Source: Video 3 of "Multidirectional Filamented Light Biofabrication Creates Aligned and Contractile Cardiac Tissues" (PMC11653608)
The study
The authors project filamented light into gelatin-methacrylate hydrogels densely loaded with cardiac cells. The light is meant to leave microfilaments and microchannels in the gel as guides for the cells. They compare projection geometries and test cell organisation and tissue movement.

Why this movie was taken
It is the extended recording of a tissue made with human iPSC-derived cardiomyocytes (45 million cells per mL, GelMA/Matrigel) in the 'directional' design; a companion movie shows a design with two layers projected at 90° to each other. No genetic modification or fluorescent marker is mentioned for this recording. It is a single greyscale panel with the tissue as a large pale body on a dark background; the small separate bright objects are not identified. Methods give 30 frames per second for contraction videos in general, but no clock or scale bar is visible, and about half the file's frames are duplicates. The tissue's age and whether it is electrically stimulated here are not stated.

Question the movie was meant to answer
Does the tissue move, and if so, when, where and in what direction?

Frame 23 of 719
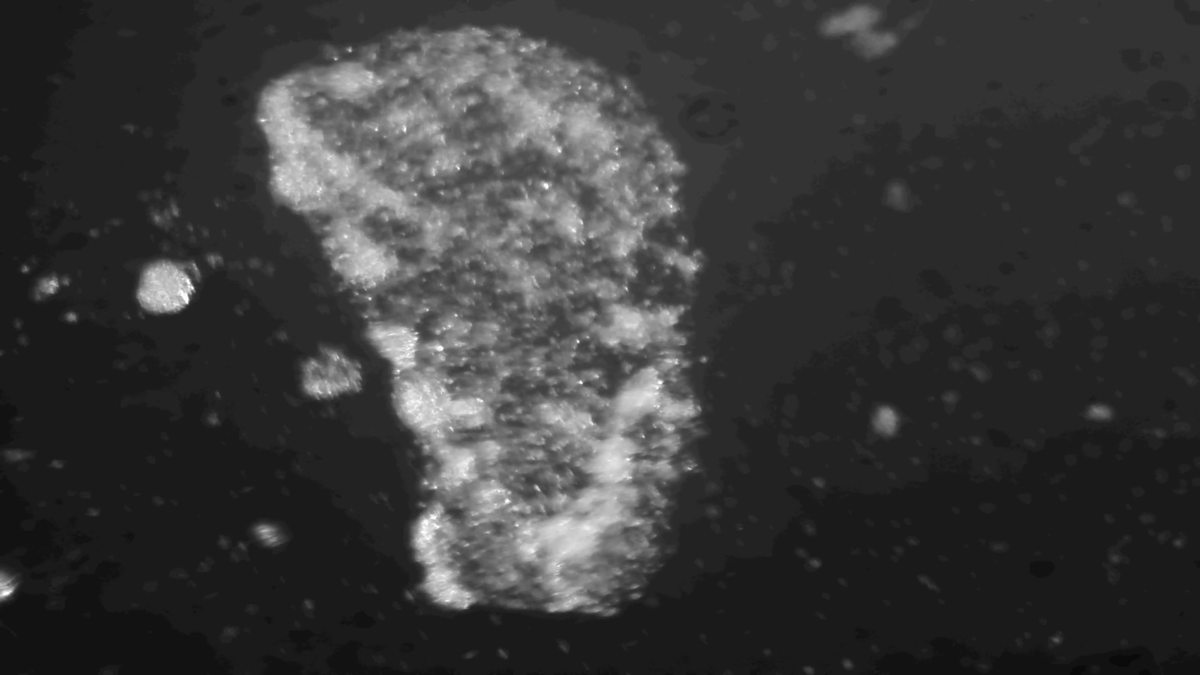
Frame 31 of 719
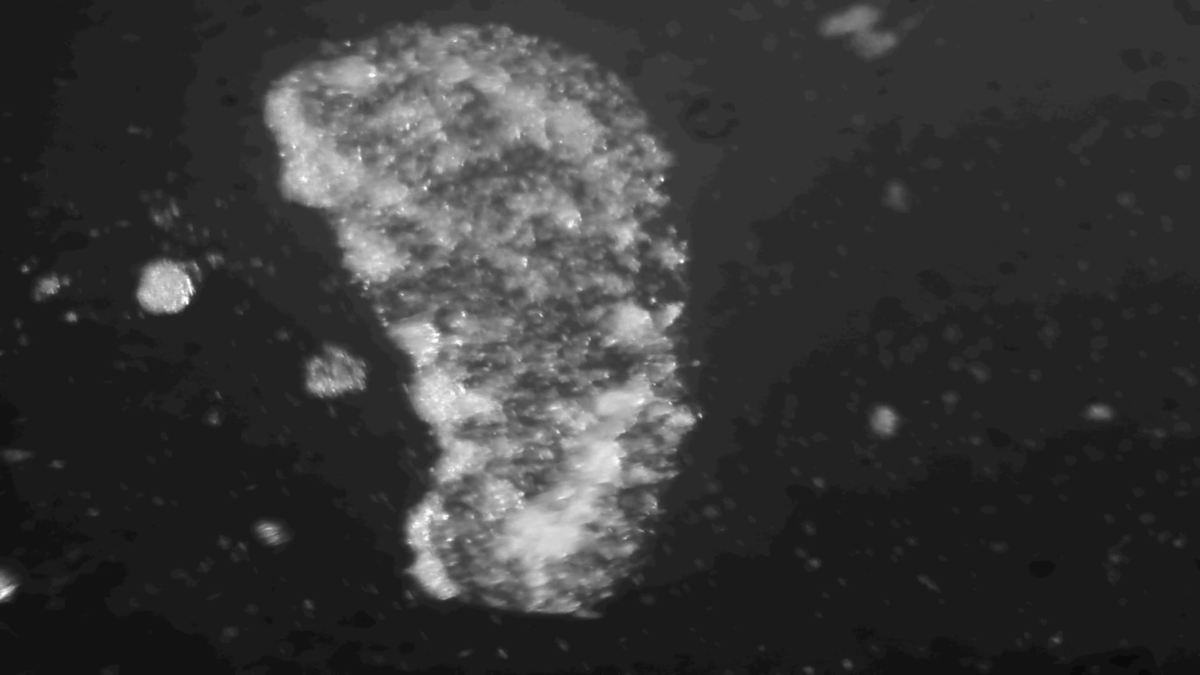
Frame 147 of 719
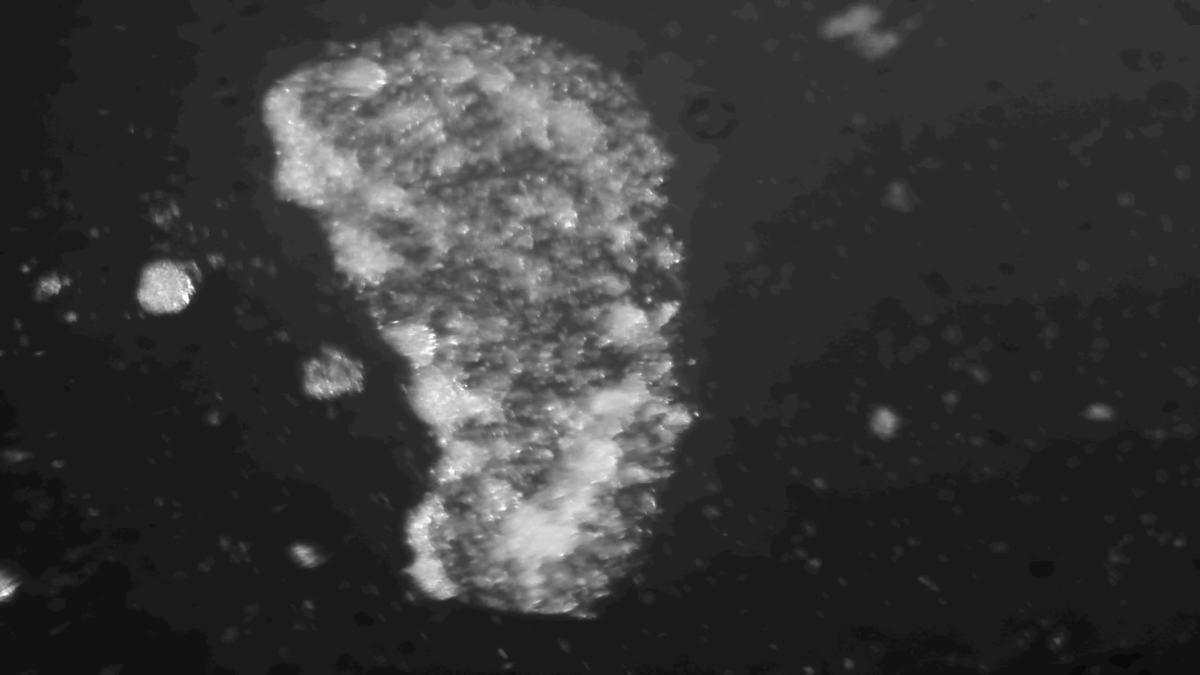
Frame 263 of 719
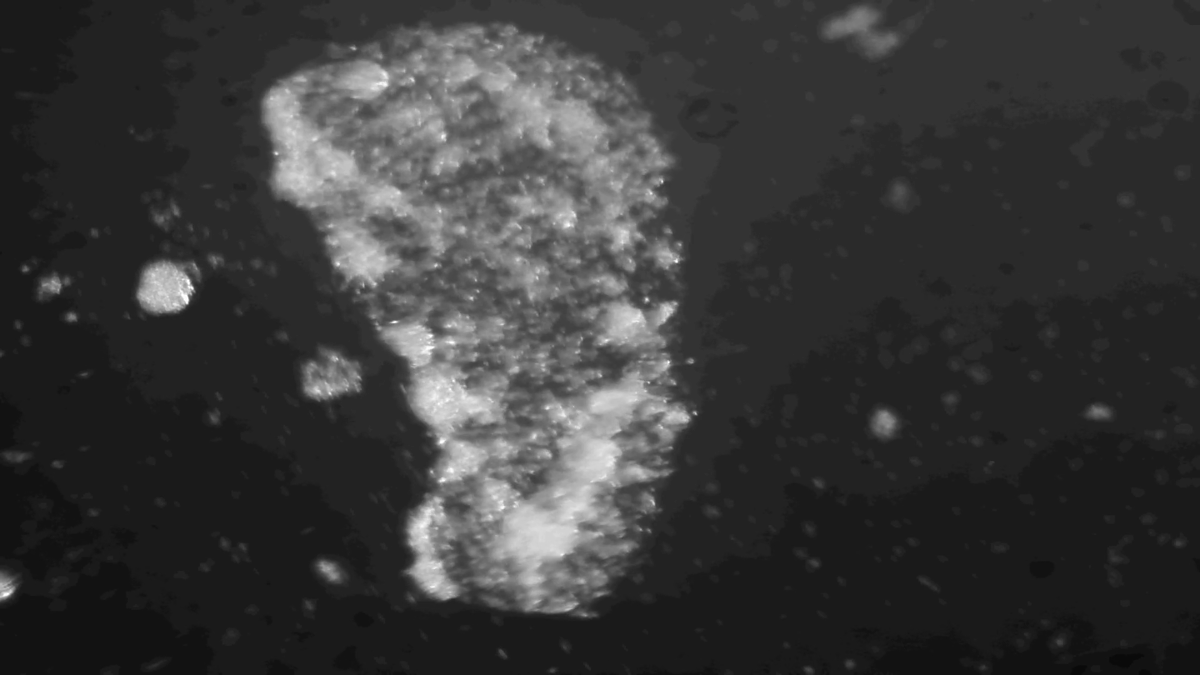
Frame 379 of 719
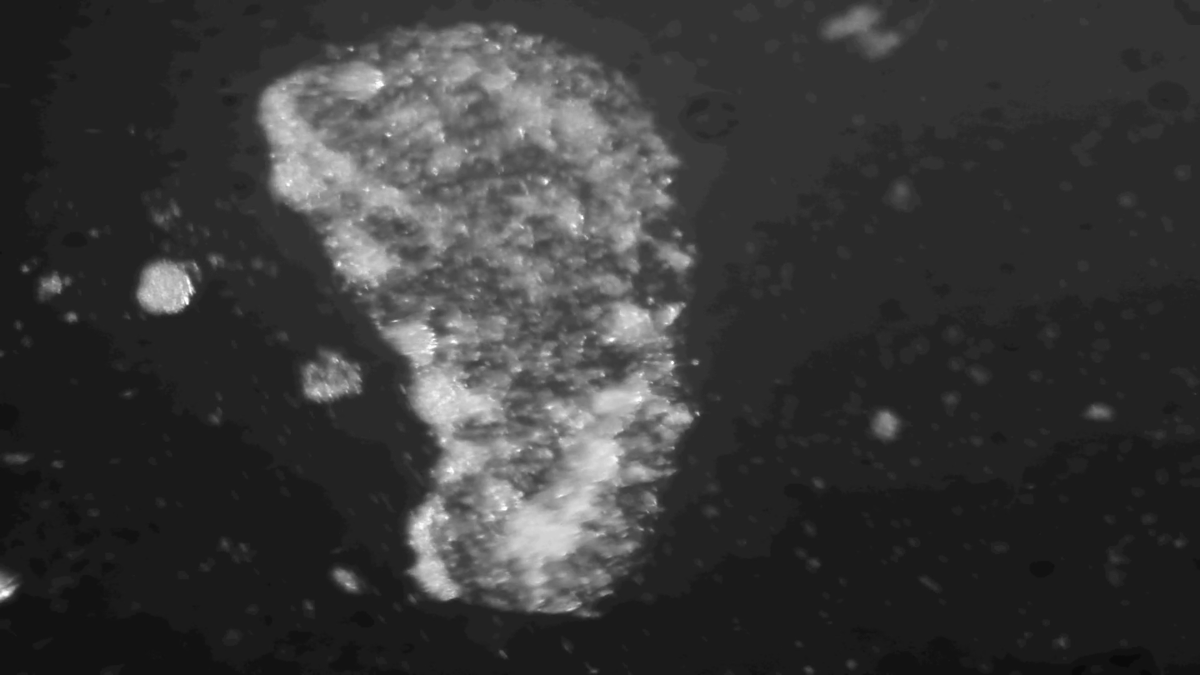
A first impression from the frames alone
The lead passes from the broad half to the narrow half and back while every beat is kept. Earlier tracking in the notes has the broad half's opposite edge leading the narrow tip by about 1.5 frames in the first beats, lagging by about 4 near frame 405, drawing level by about 641 and leading again in the last beat. Both halves make the same number of beats. A fixed elastic delay through the gel cannot change sign. The first-firing site or conduction between the halves therefore probably moves, meaning the tissue may hold at least two competing pacemaker regions. The background mentions nothing of this kind.

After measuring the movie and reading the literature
Two halves of heart tissue change beat order
In one lab-made strip of human heart muscle, the broad half's right edge moved before the narrow tip in 7 of 24 beats, level with it in 4 and after it in 13, though both halves made every beat; whether the spot that starts each beat really moves was not tested.

What cannot be tested here comes first. A moving origin of the heartbeat needs voltage or calcium mapping, pacing from either end and sister tissues; this recording offers only motion in one tissue.

Within that limit the change in order is real. Optical flow on duplicate-free frames finds 24 beats in both halves. The broad half's right edge moves before the tip in 7 of 24 beats, level with it in 4 and after it in 13. It is ahead by 1.6 to 1.8 file frames in the first three beats and behind by 4.3 in beat 14. The change is not smooth: beat 10 jumps back to a small lead. Each lead is shorter than one sampled step of 2 file frames.

Local shortening, which rigid motion does not produce, shows the same swing, while neck and tip keep a nearly fixed delay. The break therefore lies between broad half and neck. By shortening, however, the broad half is ahead only in beats 1 to 3, and in the last beat it is level, so the late return of the lead is not secure.

Video 5, apparently the opening of the same recording with twice as many distinct frames, shows the right edge ahead in 3 of 4 full beats. The outer corner does not clearly lead there. In 11 of 13 trailing beats the outer corner is pulled back before it contracts. The tip is pulled back in 2 of 4 Video 5 beats, but not in beats 1 to 3 of the main movie. In 3 of 4 Video 5 beats the right edge and left neck start on the same frame, which fits an origin near the junction as well.

Video 4, of another design, keeps delays constant to 0.2-0.3 file frames except at its bottom edge. Calcium Video 7 varies by less than one of its frames. There is no independent repeat.

Two initiating regions joined by a slow junction remain the best account, at about 0.55. A single tip origin with rate-dependent delay (0.2) explains the trailing beats, and an origin near the junction (0.17) is also open. Mean motion falls from 10.9 to 7.8 pixels as the halves separate, partly because averaging out-of-step halves must give this.

The paper mentions asynchronous cells but, where read, no timing between regions; Figure 5B is one frame. Frequent switching of the site of origin is established in mouse and rat cultures. What is left as new is one case, seen as motion, in a 3D human tissue.

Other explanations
1) One origin in the tip or neck, with a variable, rate-dependent delay across the junction. For: it explains the 13 trailing beats and the graded lags; by strain only 3 of 24 beats need anything else. Against: the right edge starts first in 3 of 4 Video 5 beats by half-rise, and the tip is pulled back in 2. 0.2.
2) One origin near the junction or deep in the tissue, with varying delay in each arm. For: in Video 5 the right edge and left neck reach 10% on the same frame in beats 1, 3 and 4. Against: in beat 2 the right edge is one frame before the neck and two before the tip; by half-rise it precedes the neck in 3 of 4, though the neck's peak hit the search limit there, so its half-rise is approximate. 0.17.
3) Passive elastic transmission, rotation or focus change. Against: local shortening, the nearly fixed neck-tip delay and the beat-specific jumps. 0.05.
4) Uneven frame dropping. Against: it would shift both regions in the same frame, and Video 5 agrees. 0.01.
5) External 1 Hz pacing with partial capture: tip intervals range from 26.0 to 31.4 frames, too irregular for simple capture, but stimulation is not stated and the grid test did not settle it. 0.02.

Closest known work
Nearest, opened: PMC9541716, murine cardiomyocyte cultures on stretchable electrode arrays. Activity starts at the edge, the site of origin switches frequently, and the authors argue that another region takes over when the primary pacemaker slows. Same: beat-to-beat change of activation order and the proposed rate link. Differs: mouse cultures with electrical recording, against motion only in a 3D human tissue. Opened: PMC4452796, rat monolayers with about 2.8 activation sites per 30 s recording on PDMS and 1.3 on glass, sites taking over in turn. Abstracts only: PMC8178324, synchronous beating in cardiomyocyte clusters; PMC3123623, two cardiomyocyte networks joined by fibroblasts that slow the signal. Left as new: a swing in mechanical order between two parts of one light-fabricated human tissue with 1:1 beating kept. Five searches found no such report, which is a limited search.

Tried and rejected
Single-reference tracking of Video 4 failed because that tissue drifts beyond the search range; replaced by per-beat references. Per-patch activation maps were unreliable where motion reverses at the right middle edge. Two clean conduction delays were looked for: lags spread continuously. A fixed pacing grid: residual SD 1.1-1.4 frames, range 4-5, not decisive. Lag against interval is confounded; lag does not predict the next tip interval (r = -0.19, p = 0.38). The five-beat correlation of lag with period (r = -0.47) uses overlapping windows, so its p value is not used.

